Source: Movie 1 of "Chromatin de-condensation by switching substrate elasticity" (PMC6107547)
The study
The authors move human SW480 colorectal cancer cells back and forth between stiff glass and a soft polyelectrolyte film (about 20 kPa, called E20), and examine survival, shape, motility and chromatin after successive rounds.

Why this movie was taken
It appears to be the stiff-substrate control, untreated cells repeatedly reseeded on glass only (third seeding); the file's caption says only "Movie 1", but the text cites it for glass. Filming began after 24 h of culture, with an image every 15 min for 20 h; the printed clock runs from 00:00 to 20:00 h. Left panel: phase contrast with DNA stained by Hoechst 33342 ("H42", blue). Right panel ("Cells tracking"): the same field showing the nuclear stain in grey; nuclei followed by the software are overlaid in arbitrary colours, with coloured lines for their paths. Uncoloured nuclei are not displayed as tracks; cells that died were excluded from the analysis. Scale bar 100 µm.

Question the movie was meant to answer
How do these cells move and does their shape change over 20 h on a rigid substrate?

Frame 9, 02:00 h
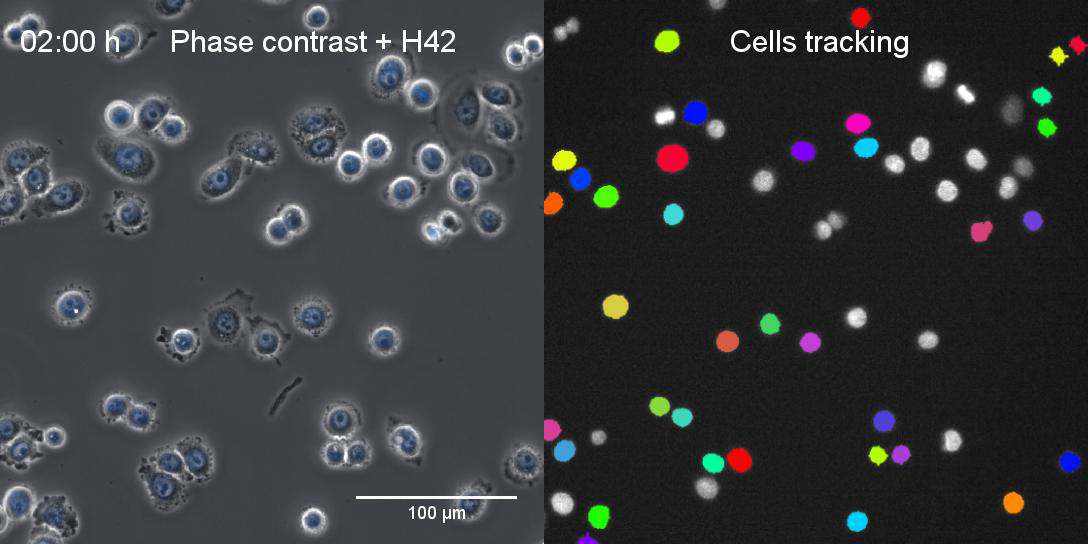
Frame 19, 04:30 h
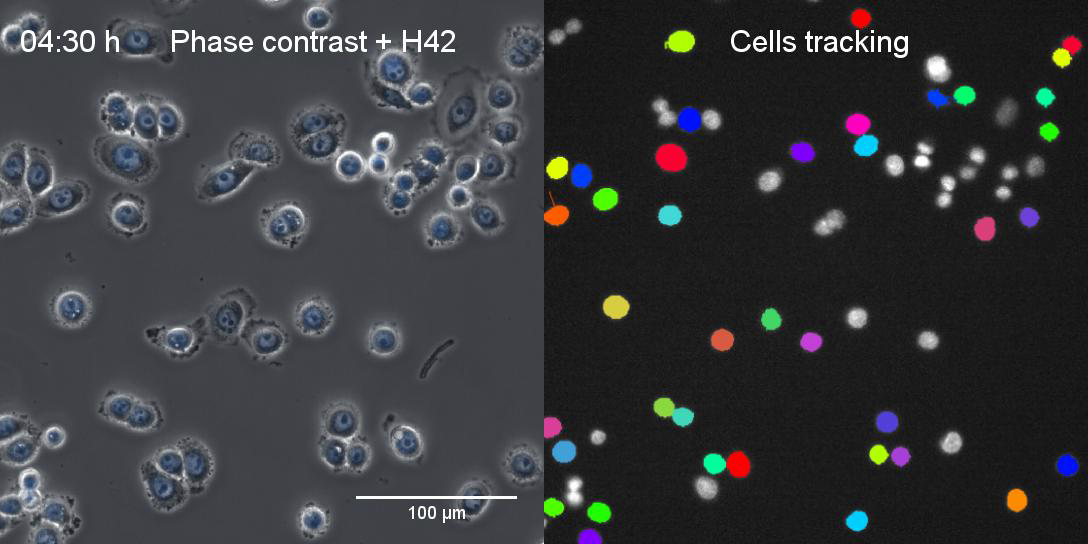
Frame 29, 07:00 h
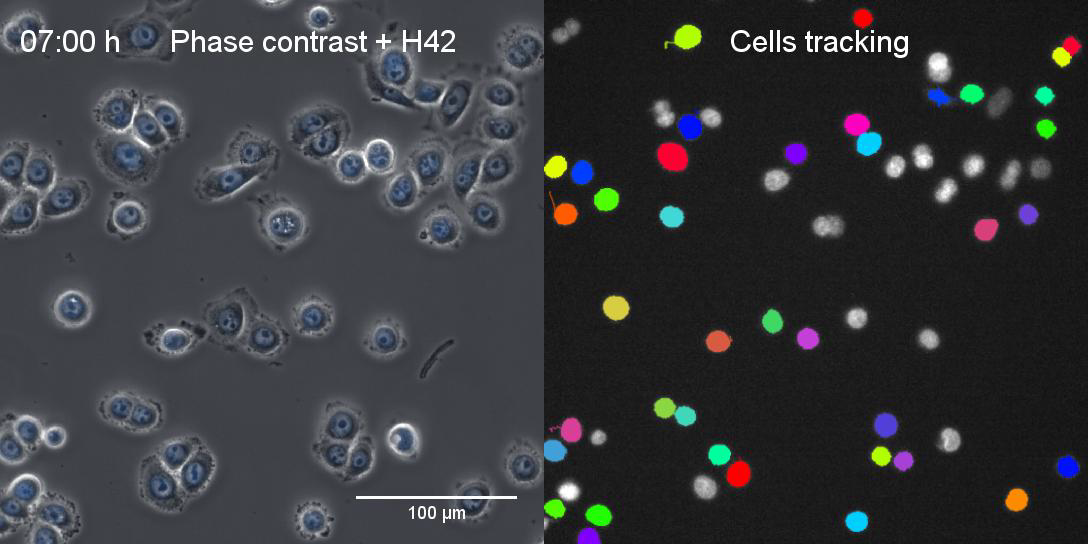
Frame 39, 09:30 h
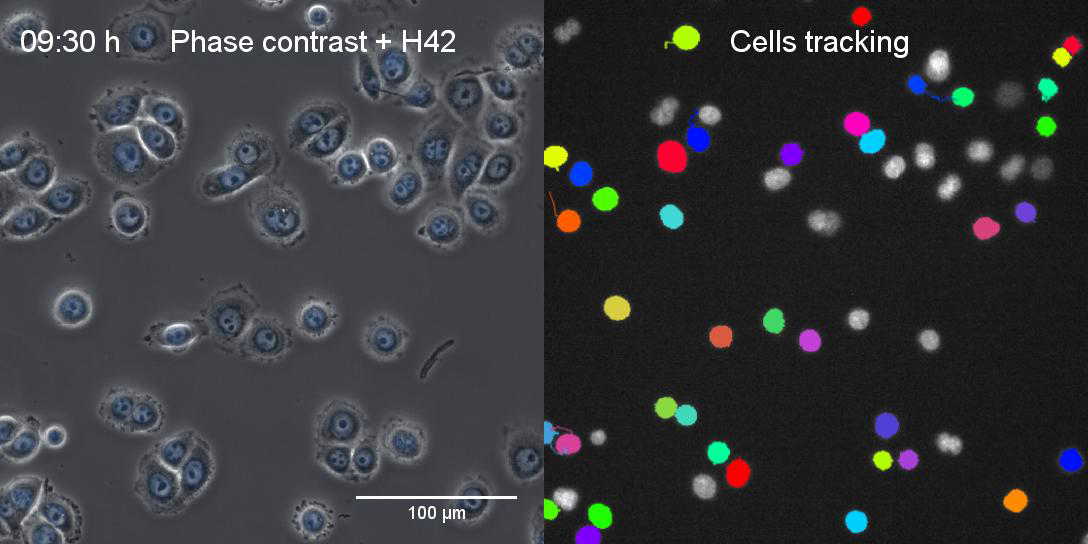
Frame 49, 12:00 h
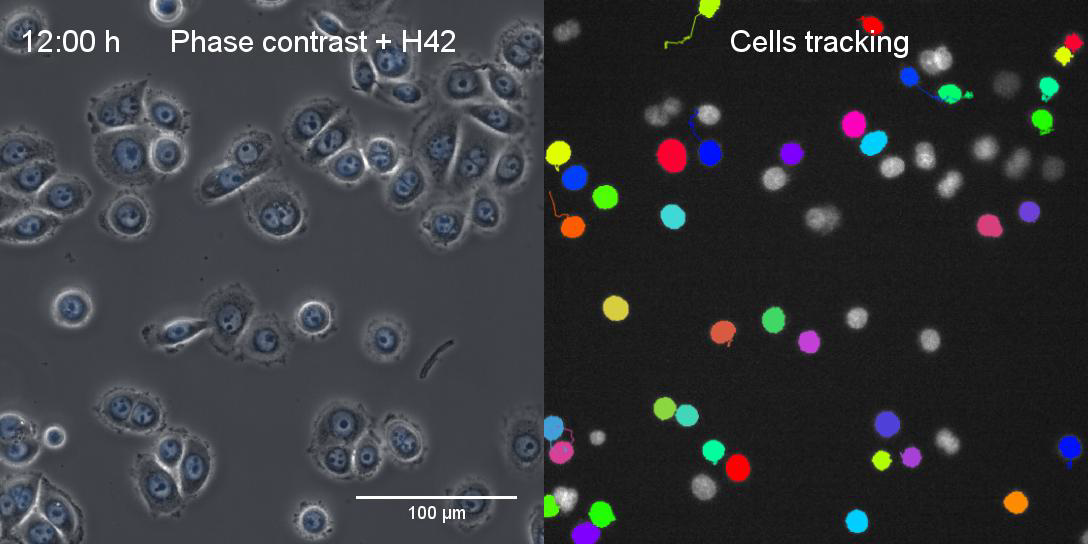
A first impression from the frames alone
Most divisions separate chromosomes and furrow, then return to one binucleate outline. Seen: about a dozen pairs rejoin as two touching nuclei in one ruffled outline, typically within about three hours of chromosome separation. All four pairs in the right-hand cluster do so by 06:45. Known: failed abscission or chromatin trapped in the bridge can cause furrow regression, and Hoechst plus excitation light can damage DNA. Inference: the ring constricts but the bridge is not completed. If so, much of the nuclear size and shape in this control may come from induced or intrinsic polyploidisation and not from glass stiffness.

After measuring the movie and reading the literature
Most filmed cancer cells fail to finish dividing
In one control film of colon cancer cells on glass, 13 of 16 cells that pulled their chromosomes apart and pinched in two appeared to merge back, mostly within one to three hours, into one cell with two nuclei; the cause is untested, but the DNA dye and its excitation light are the leading suspects.

The decisive tests cannot be run: no film lacks the dye and none marks the membrane. The outcome is seen; its cause and mechanism are inferred.

In the glass control, cells round up, separate chromosomes and pinch into two bodies. In 13 of 16 such divisions the cleft then fades and one spread outline with two touching nuclei remains; 11 form the core set, 2 are less certain, and 3 gave lasting daughters. All four in the right-hand cluster regress by f27, as first reported. Four more mitoses failed without clean separation, two still unresolved at the end.

Three to six hours later, sister nuclei lie 3.6-11.2 um apart in the 11 core pairs and 18-20 um in two finished pairs; the bright border between them is weaker. Two pairs keep ridge values near the finished range for a time, so tightly pressed daughters remain possible for a few.

Why? About one binucleate cell is present at the start and a dozen at the end, so failure at this rate probably did not precede filming. The same laboratory found 185 of 212 SW480 cells completing mitosis on glass with 0.1 ug/mL Hoechst; here the dose is 2 ug/mL. That comparison is imperfect: selected mitotic cells, 2.5 h, more frequent imaging. Unfilmed cells grow to fill the dish. I favour dye plus excitation, about 60%. Against it, failures begin by f6 and completions occur both early and late, so there is no trend with exposure.

Furrow regression is not seen in the five other movies opened. In Movie 4, 2 of 2 mitoses made no two daughters, but on soft film and without regression. Movies 3, 6 and 7 gave no usable divisions, and Movie 2's cells are dead or static. The count therefore applies to Movie 1 alone.

The wider inference is only partly right. Nuclear areas (Fig. 2) and electron microscopy come from fixed cells that were not filmed, so this failure cannot explain them. It does touch Movie 1 and Fig. 3: some glass tracks belong to sisters separating after division, and the filmed population is changing in ploidy.

The paper does not report it in the text, figures or supplement I examined. Dye and light toxicity, and abandoned cytokinesis giving binucleate cells, are known. This is a striking, probably imaging-induced case of a known kind.

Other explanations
1. Intrinsic SW480 failure, or an effect of reseeding or low density: about 20%. For: unstable line; one binucleate before filming; no dose trend. Against: 87% completion in 2013; about one binucleate at f1; growth in Fig. S2B; Fig. 2B glass shows three single nuclei (too few to weigh).
2. Daughters complete but tightly pressed: about 10% for the set, more for (510,50), (30,35) and (290,218). For: no membrane marker; some ridge values overlap. Against: most ridges vanish and one outline lasts hours. This is the first reader's stated refutation and cannot be run.
3. Other culture stress (chamber, temperature, CO2): about 7%, not separable.
4. Projection, focus, display, or fusion of unrelated cells: about 3%. Only sisters merge, and the cleft fades with nuclei side by side.
Bridge chromatin and abscission-checkpoint failure are a possible mechanism, not a rival: a thin Hoechst link is seen in 1 case, (290,218) f6; it is not resolved in the others.

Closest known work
Nearest, opened: PMC3805547. Same laboratory, SW480 on glass, Hoechst 0.1 ug/mL: 185/212 complete mitosis, 4.8% segregation abnormalities; no furrow regression in passages read. Left as new: the opposite outcome, 3 of 16, in one film at 2 ug/mL.
PMC11468280, opened: Hoechst is cytotoxic and antiproliferative at higher doses, G2/M arrest cited; no binucleation in passages read.
Abstracts only: PMC10620154 (light-induced mitotic defects); PMC5962532 (SiR-Hoechst, DNA damage); PMC12217976 and PMC5192180 (DNA bridge or checkpoint failure giving abandoned cytokinesis or binucleate cells).

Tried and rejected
A check distances: wrong seeds for three pairs, redone in a check. Automatic condensed-chromatin search recovers divisions in Movie 1 but gives many false hits, so the catalogue is by eye and edge cells may be missed. A binucleate entering from the left at f58 formed off-screen and is not counted. Rejected: the claim that this explains nuclear size in the paper's glass control, as Fig. 2D and Fig. 4 use fixed unfilmed cells.

